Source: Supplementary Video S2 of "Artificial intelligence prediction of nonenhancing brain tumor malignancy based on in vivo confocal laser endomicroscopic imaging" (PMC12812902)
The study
During brain tumor surgery, the authors image tissue in patients whose tumors do not enhance on preoperative MRI, using a handheld confocal laser endomicroscopy probe. They test computer models that sort the images into low or high tumor grade, either frame by frame or as whole sequences, against histology.

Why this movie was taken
It is one of three example sequences, from a patient's oligodendroglioma (histological grade held back here). Fluorescein sodium (5 mg/kg) was given intravenously within minutes before imaging; it stays outside cells, so background is bright and cells are dark silhouettes. One grayscale view, no panels. The probe touches the tissue and takes about one image every 1.3 s; how this maps onto movie frames is not stated, nor is the scale. Probe or brain movement and red blood cells can cause artifacts. Blocky squares in the file are probably video compression.

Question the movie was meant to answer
What cell density, cell shapes and background texture can be seen across successive images, and what tumor grade do they suggest?

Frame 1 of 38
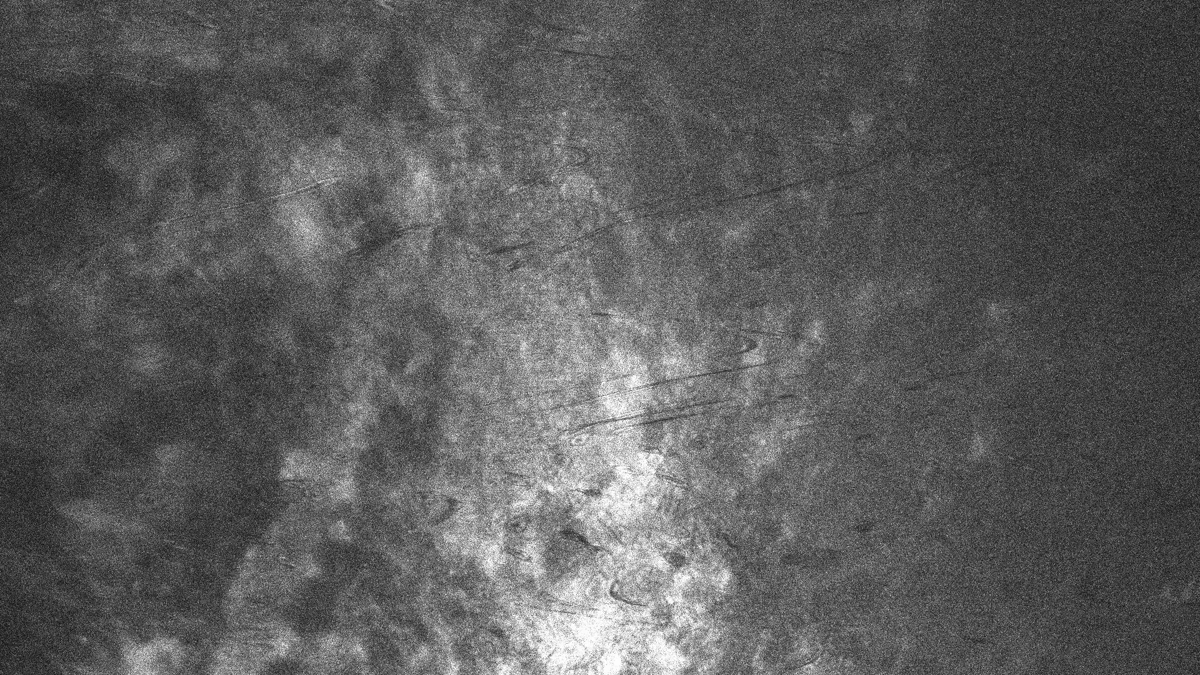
This is living human brain infiltrated by an oligodendroglioma, a glioma whose cells spread among neurons, axons, resident glia and small vessels. Fluorescein given intravenously circulates in the plasma and reaches the extracellular space where the blood-brain barrier lets it through. Intact membranes keep it out, so cell bodies should appear as dark silhouettes in a labelled matrix. In gliomas generally, higher grade tends to bring denser, more irregular cells and more abnormal vessels, while infiltrated low-grade tissue often keeps a fibrillar background with scattered cells. The sequence asks which pattern this tissue holds as the probe samples it.

At this moment the labelled layer is uneven: one region is strongly labelled and fades into dim tissue, which may reflect local leakage, dye-rich fluid or blood at the surface, or uneven probe contact. Other clinical work warns that spilled plasma can be mistaken for dye in the tumor matrix [PMC12066426]. Thin, dark, roughly parallel streaks cross the labelled region and some bend back in hooks, which suits red cells drifting in fluid during the scan better than fibers. A few small dark bodies and curved outlines could be cells or red cells. The broad, soft-edged dark patches are too ill-defined to count, so density and grade cannot yet be judged.

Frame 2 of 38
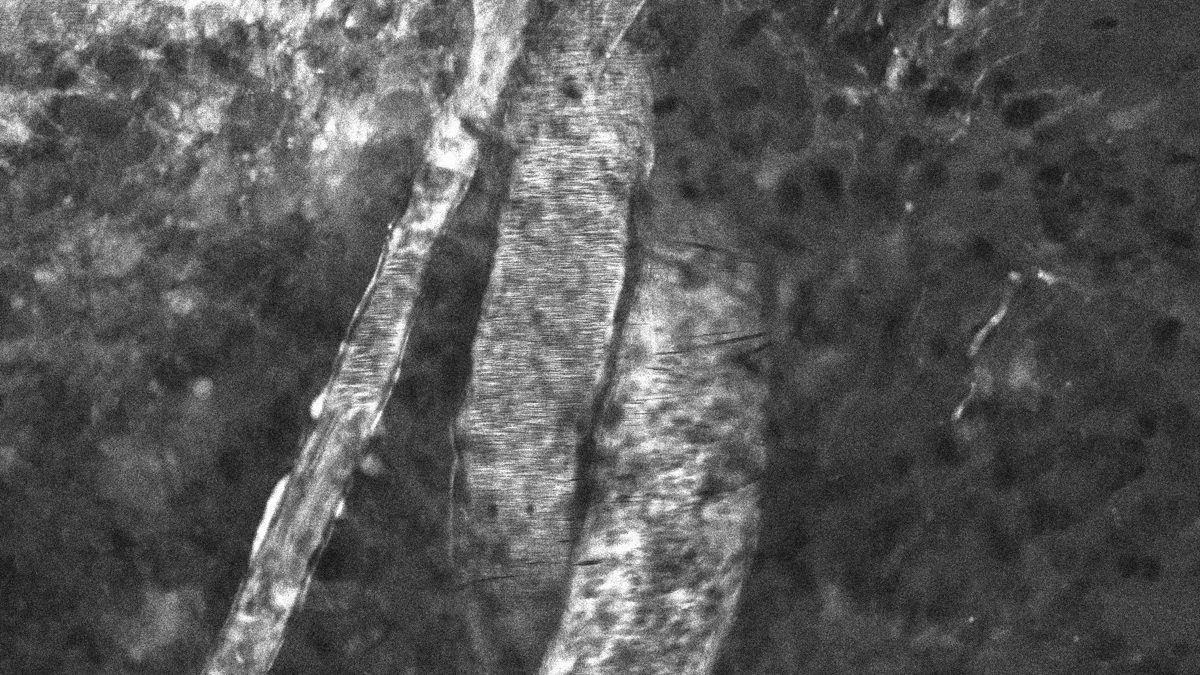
The tissue now in view is perfused brain: large vessels carry fluorescein-labelled plasma through much dimmer parenchyma. The bright patches of the previous image partly line up with these vessels after a small displacement, so the probe has probably looked deeper at nearly the same site. In the middle vessel and part of the narrow one, blood cells probably move faster than the laser scans, breaking the lumen into fine stripes. The right-hand vessel resolves many small dark bodies, probably red cells in slower flow. Its lumen is many red cells wide, so this is a venule or arteriole, not a capillary.

Dye stays largely within sharp walls, suggesting a fairly intact barrier, as expected in a nonenhancing tumor, although the patchy label beside the narrow vessel could be leakage. Beyond the right-hand vessel, rounded dark cell bodies lie separated around thin, broken labelled strands. The strands show no lumen, so they may be fine capillaries or processes of cells that hold dye. Tumor cells, neurons and glia cannot be told apart, but no crowded sheet is visible.

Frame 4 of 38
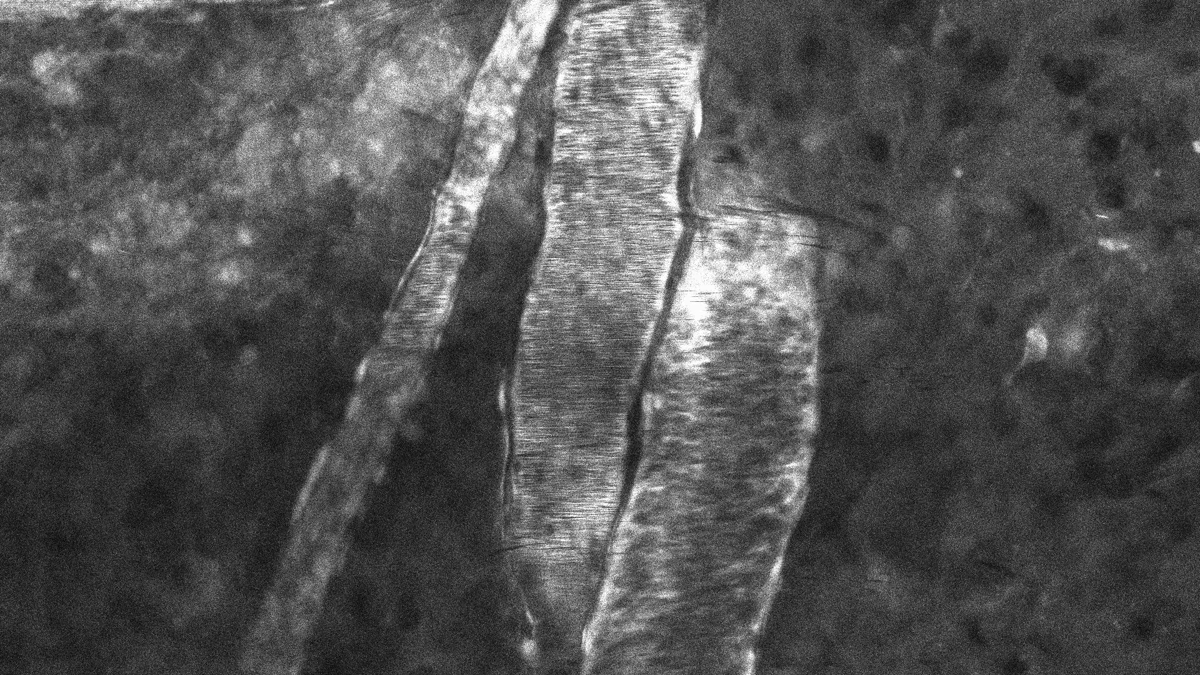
The same vessels stay perfused, and blood continues to flow through them. The middle vessel keeps its fine striping in every image, as expected if red cells pass faster than the scan can follow. In the right-hand vessel, the dark bodies that were mostly resolved are now drawn out into streaks along much of the lumen, with a darker core and brighter margins. Red cells probably concentrate in the center, leaving labelled plasma along the wall; faster flow or a different optical depth could explain the change. A brief kink across all three vessels is movement during scanning, not vessel contraction.

Dye remains sharply confined by these walls, and the patchy label beside the narrow vessel does not spread or brighten, giving no sign of active leakage over this short interval. To the right, dark cell bodies remain separated in dim matrix. This favors a low-density infiltrated pattern here, but one perivascular site cannot establish grade.

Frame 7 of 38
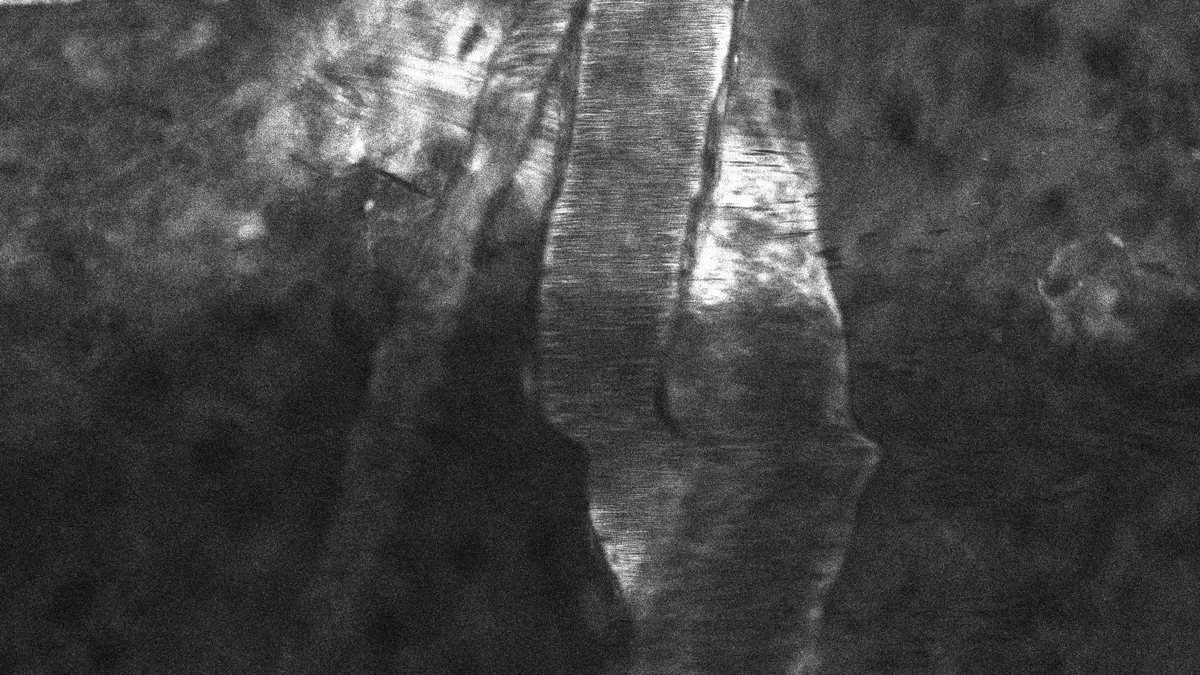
The vessels remain perfused while the probe samples them at a shifting depth. Fine striping persists in the middle vessel, consistent with continued fast red-cell flow. In the newest image, vessels and parenchyma dim together partway down the scan and the vessels jog sideways, so contact or depth probably changed rather than perfusion failing. Below that point the partition between the middle and right vessels is lost; movement could blur it, or the lumens could meet or overlap there. The right vessel's persistently bright upper segment may be cell-poor plasma near its wall, where the optical section grazes the lumen.

The patch beside the narrow vessel is now about a quarter brighter. It rose in one step, as the adjacent stretch of vessel lost its sharp walls, and it carries oblique stripes like those of flowing red cells. It is therefore mostly the lumen of another vessel coming into focus, not dye spreading through tissue.

Beyond the right vessel, a teardrop-shaped body filled with dye, with a tapering process, lies against rounded dark cells; it later fades into a thin outline. It may be a damaged cell or macrophage that took up dye, or a short vessel segment. In other work fluorescein accumulates preferentially in dead cells [PMC12066426]. Scattered dark cells add no evidence of dense tumor.

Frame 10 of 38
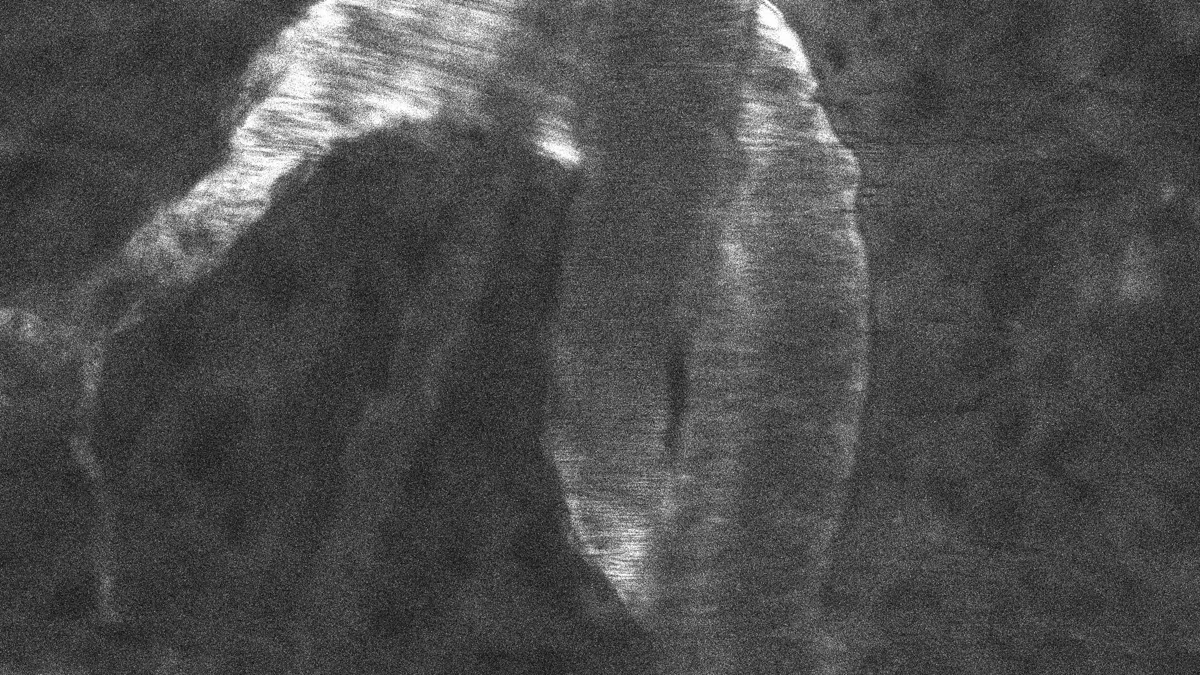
The tissue now reveals a fourth perfused vessel at the site of the striped patch. As the optical section shifts, probably deeper, this vessel gains a sharp lower edge and clear oblique flow stripes. It then resolves into a tapering trunk with thin branches at its far end. The narrow vessel fades and leaves a dim band across it, so it probably lies over the new one and its red cells absorb light. A bright stub at the middle vessel's edge suggests that the new vessel joins it or passes behind it.

The middle and right vessels still converge downstream as the dark partition between them shrinks to a slit, in images without the earlier dimming as well; confluence and overlap both remain possible. Dye stays within vessels. The parenchyma is too dim to count cells reliably, but no crowded tumor sheet appears.

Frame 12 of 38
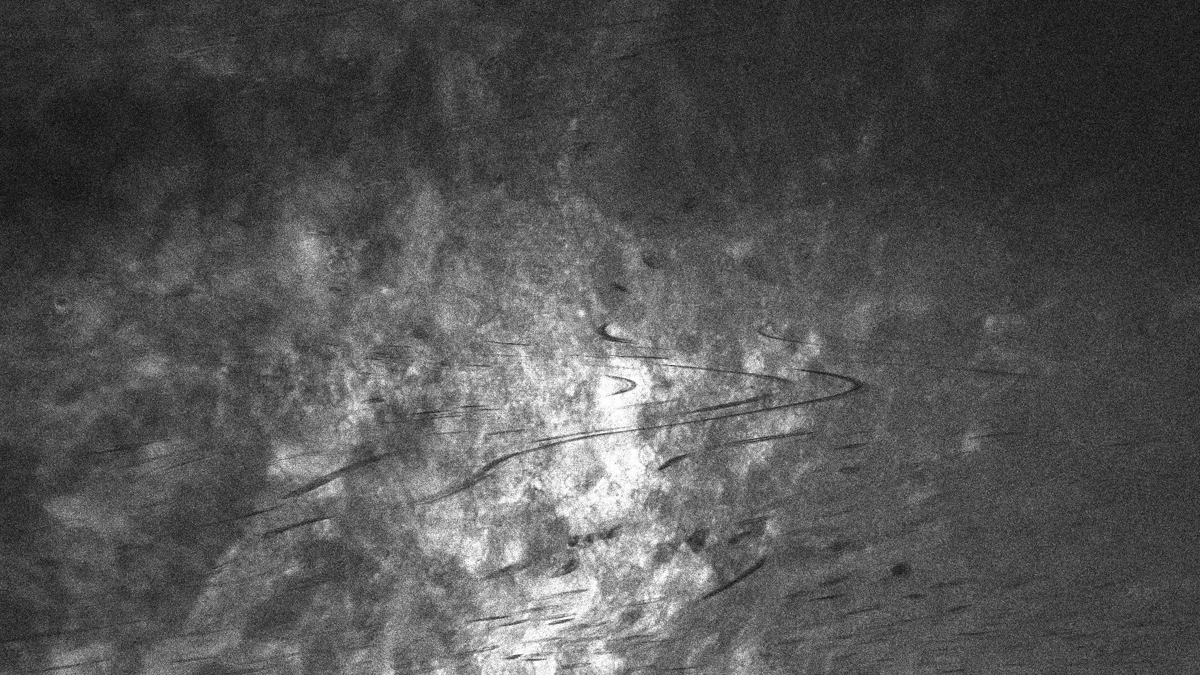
The view is now a dye-rich layer with loose red cells, and it is almost certainly the layer seen in the first image rather than something that developed around the vessels. Its bright patches and dim outlines return in nearly the same place as in frame 1, within about 1 µm if the field is 475 µm wide, as reported for a clinical probe of this kind [PMC9451600]. Nothing in it continues from the vessel image just before. The probe may have returned to its starting depth, but so exact a match also raises the possibility that this image was taken right after frame 1 and is out of order in the file. Either way, its bright matrix does not show that the vessels leaked.

The small, very dark bodies and hairpin streaks are most likely red cells drifting in a fluid film beneath the probe. Neighbouring streaks reverse at similar scan positions, as if carried together, while the granular background behind them is not smeared.

Larger, paler rounded silhouettes, plausibly cell bodies, lie in that background and look separated rather than packed. Soft edges, overlying blood and dye-rich plasma make counting and grading unreliable.

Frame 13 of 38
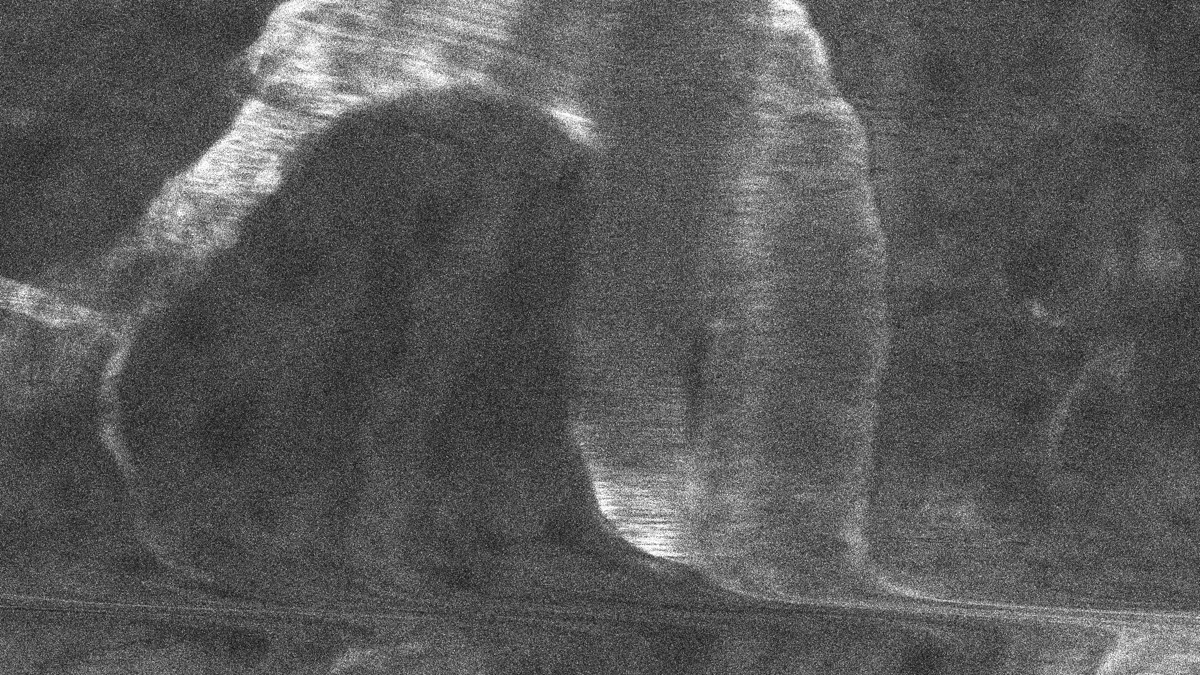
The same vessel network is back in view, still perfused and almost exactly where it stood in frame 11, displaced by only about 4 µm if the field is 475 µm wide. Nothing about the vessels records an interruption. The dye-rich image between them therefore probably belongs elsewhere in the sequence, next to frame 1, although a very brief and reversible change of depth cannot be excluded. In either case it gives no sign of leakage from these vessels.

The fourth vessel now runs as a tapering, striped trunk from thin branches toward the broad middle-right lumen, curving around an island of dim parenchyma. The partition between the middle and right vessels persists as a short dark slit. Both features would suit branches joining a collecting venule, but vessels crossing at different depths could look alike, and flow direction is not visible.

Dye remains within the walls, and the island shows no leakage. The vessels' sideways flare at their lower ends is movement during the scan, not branching. Dim parenchyma reveals no crowded sheet of cells, but too few individual cells are resolved to judge grade.

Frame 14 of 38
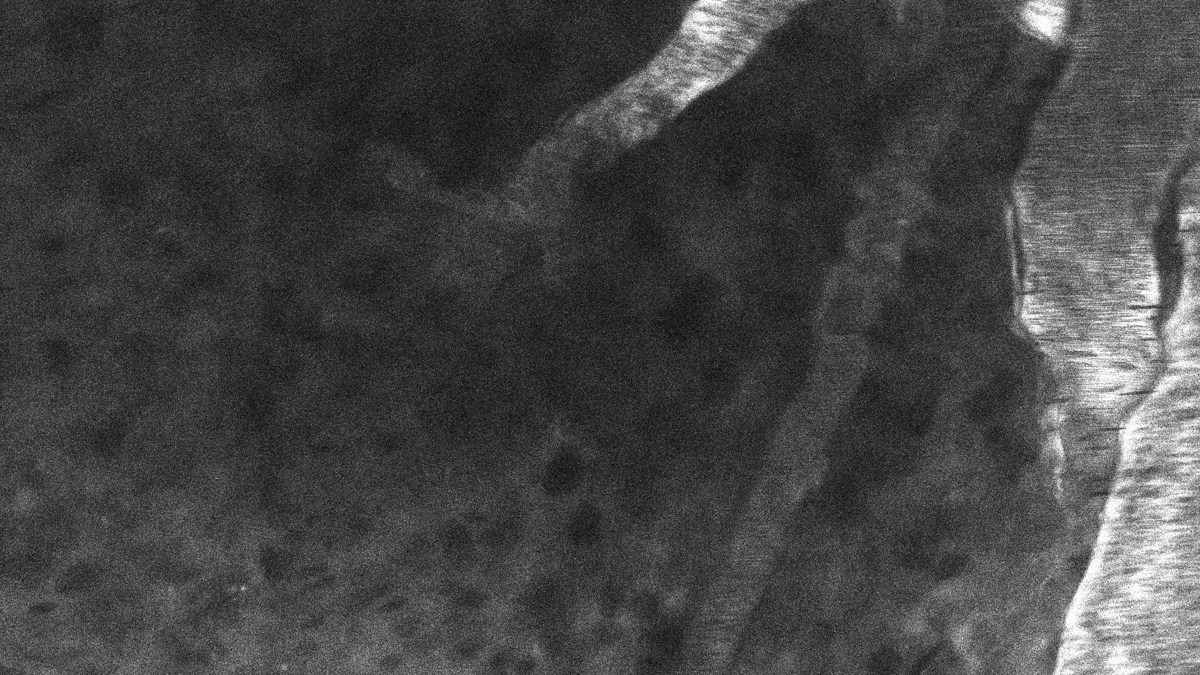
The brain beside the vessels now comes into view, and its cells are scattered rather than crowded. The probe has probably slid sideways, carrying the still-perfused network toward one edge of the view. Many rounded to oval dark bodies, likely cell somata that exclude dye, lie in a faintly labelled, finely granular matrix. They vary in size, and a looser group sits near the narrow vessel, but matrix separates most of them. This is the best evidence so far for low to moderate cellularity, favoring lower grade, although tumor cells cannot be told from neurons or resident glia and nuclear detail is not visible.

The narrow vessel is visible again, as a dim band. The middle and right vessels meet along a sharp boundary, with fine stripes on one side and coarser red-cell streaks on the other, and the middle one fades alongside it. That sharp boundary favors overlap at different depths over free mixing in one lumen, though a junction outside this section is possible. Dye remains largely within the walls, without a spreading halo.

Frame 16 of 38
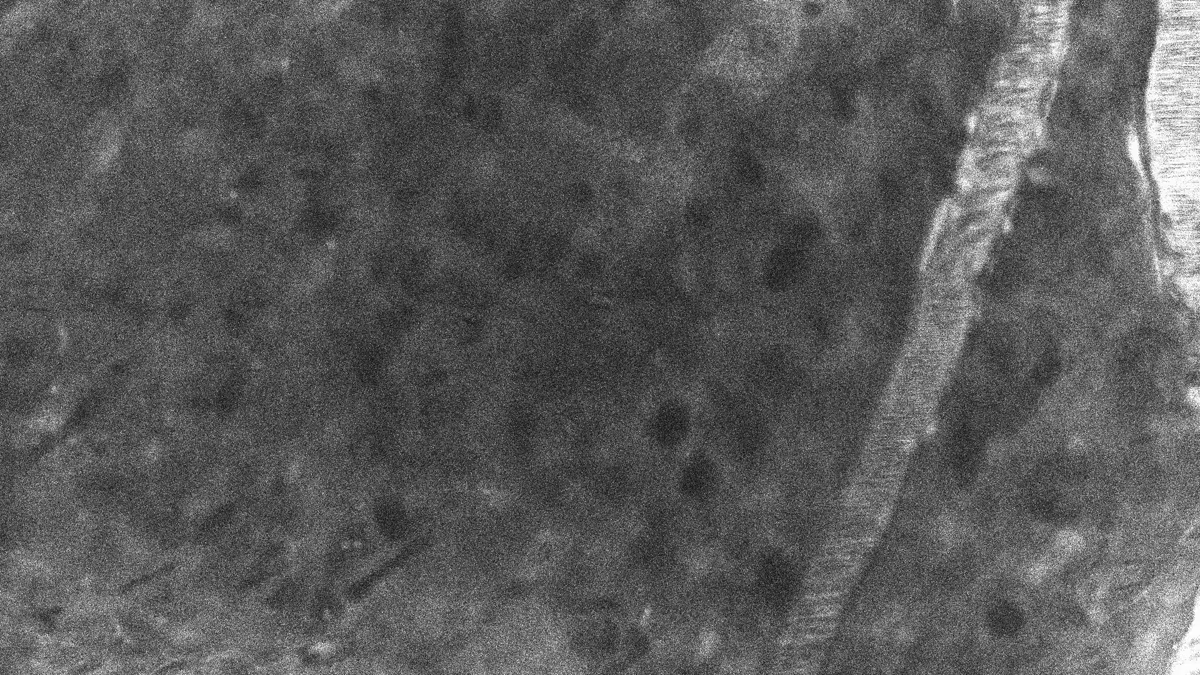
The parenchyma is now well enough labelled to show cells lying apart in a continuous, finely mottled matrix. A neighbouring pair of dark bodies to one side of the narrow vessel keeps its spacing and shifts together with that vessel, so these are fixed somata rather than drifting red cells. Most other silhouettes are also separate, with modest variation in size, which strengthens the low-to-moderate cellularity reading, though cell identity remains unknown. The short oblique dark streaks away from the vessels could be processes, fibers or red cells at the surface.

The narrow vessel sharpens and its flow stripes become clear as the fourth vessel fades, supporting my view that the narrow one lies over it; the optical section has probably moved shallower. Matrix brightening is widespread, so depth or contact explains it better than leakage. Thin labelled lines beside the narrow and middle vessels, separated from the lumens by dark gaps, may be fine capillaries or dye in the wall or perivascular space. They stay confined, without a halo.

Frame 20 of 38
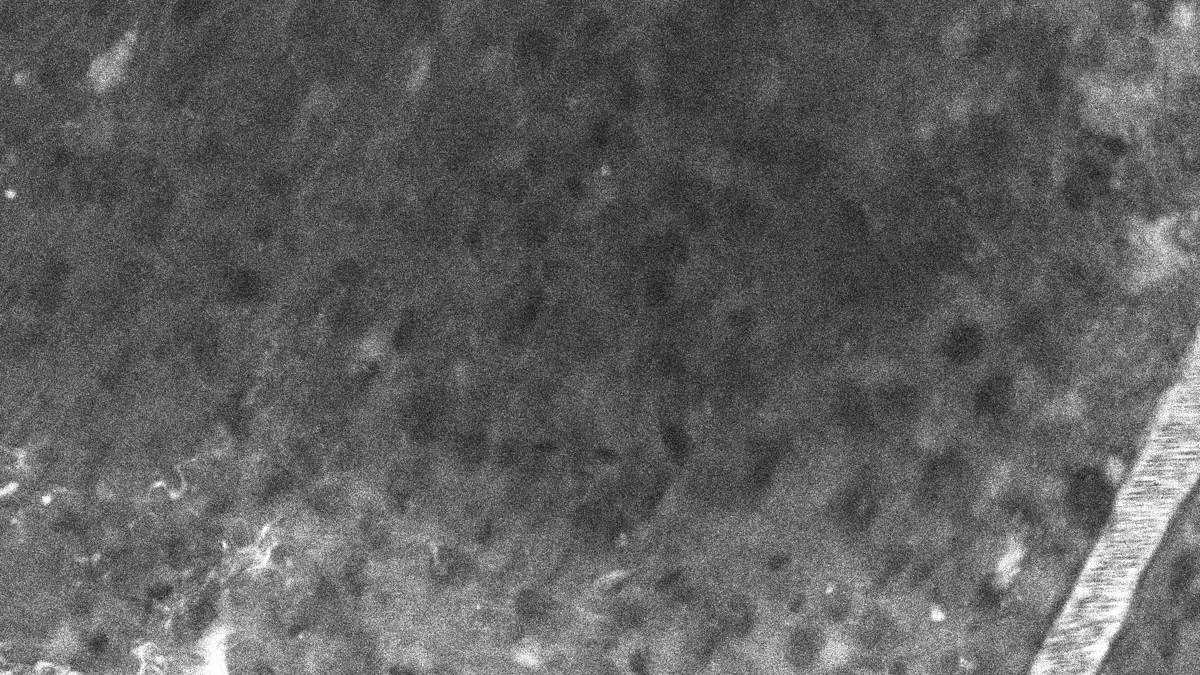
The probe has slid sideways into the tissue beyond the narrow vessel, which stays perfused and striped, and this parenchyma still holds separate cells in a continuous mottled matrix. The pair of somata and a third dark body against the vessel wall move together with it, confirming that they are fixed in the tissue. Perivascular position alone cannot distinguish tumor cell, astrocyte or pericyte. Silhouettes look more numerous where the matrix is better labelled, probably because dye makes them visible, so cellularity remains low to moderate.

The oblique dark streaks come and go between images, multiplying during a jolt and then vanishing, so they are probably red cells in a surface film, not processes or fibers as I had allowed. The newly exposed margin holds intense dye and thin, curled labelled strands, perhaps pooled fluid with disrupted surface tissue, though small tortuous vessels are possible. A newly labelled patch beside the narrow vessel appeared with the jolt, which favors a depth shift, though focal leakage is not excluded.

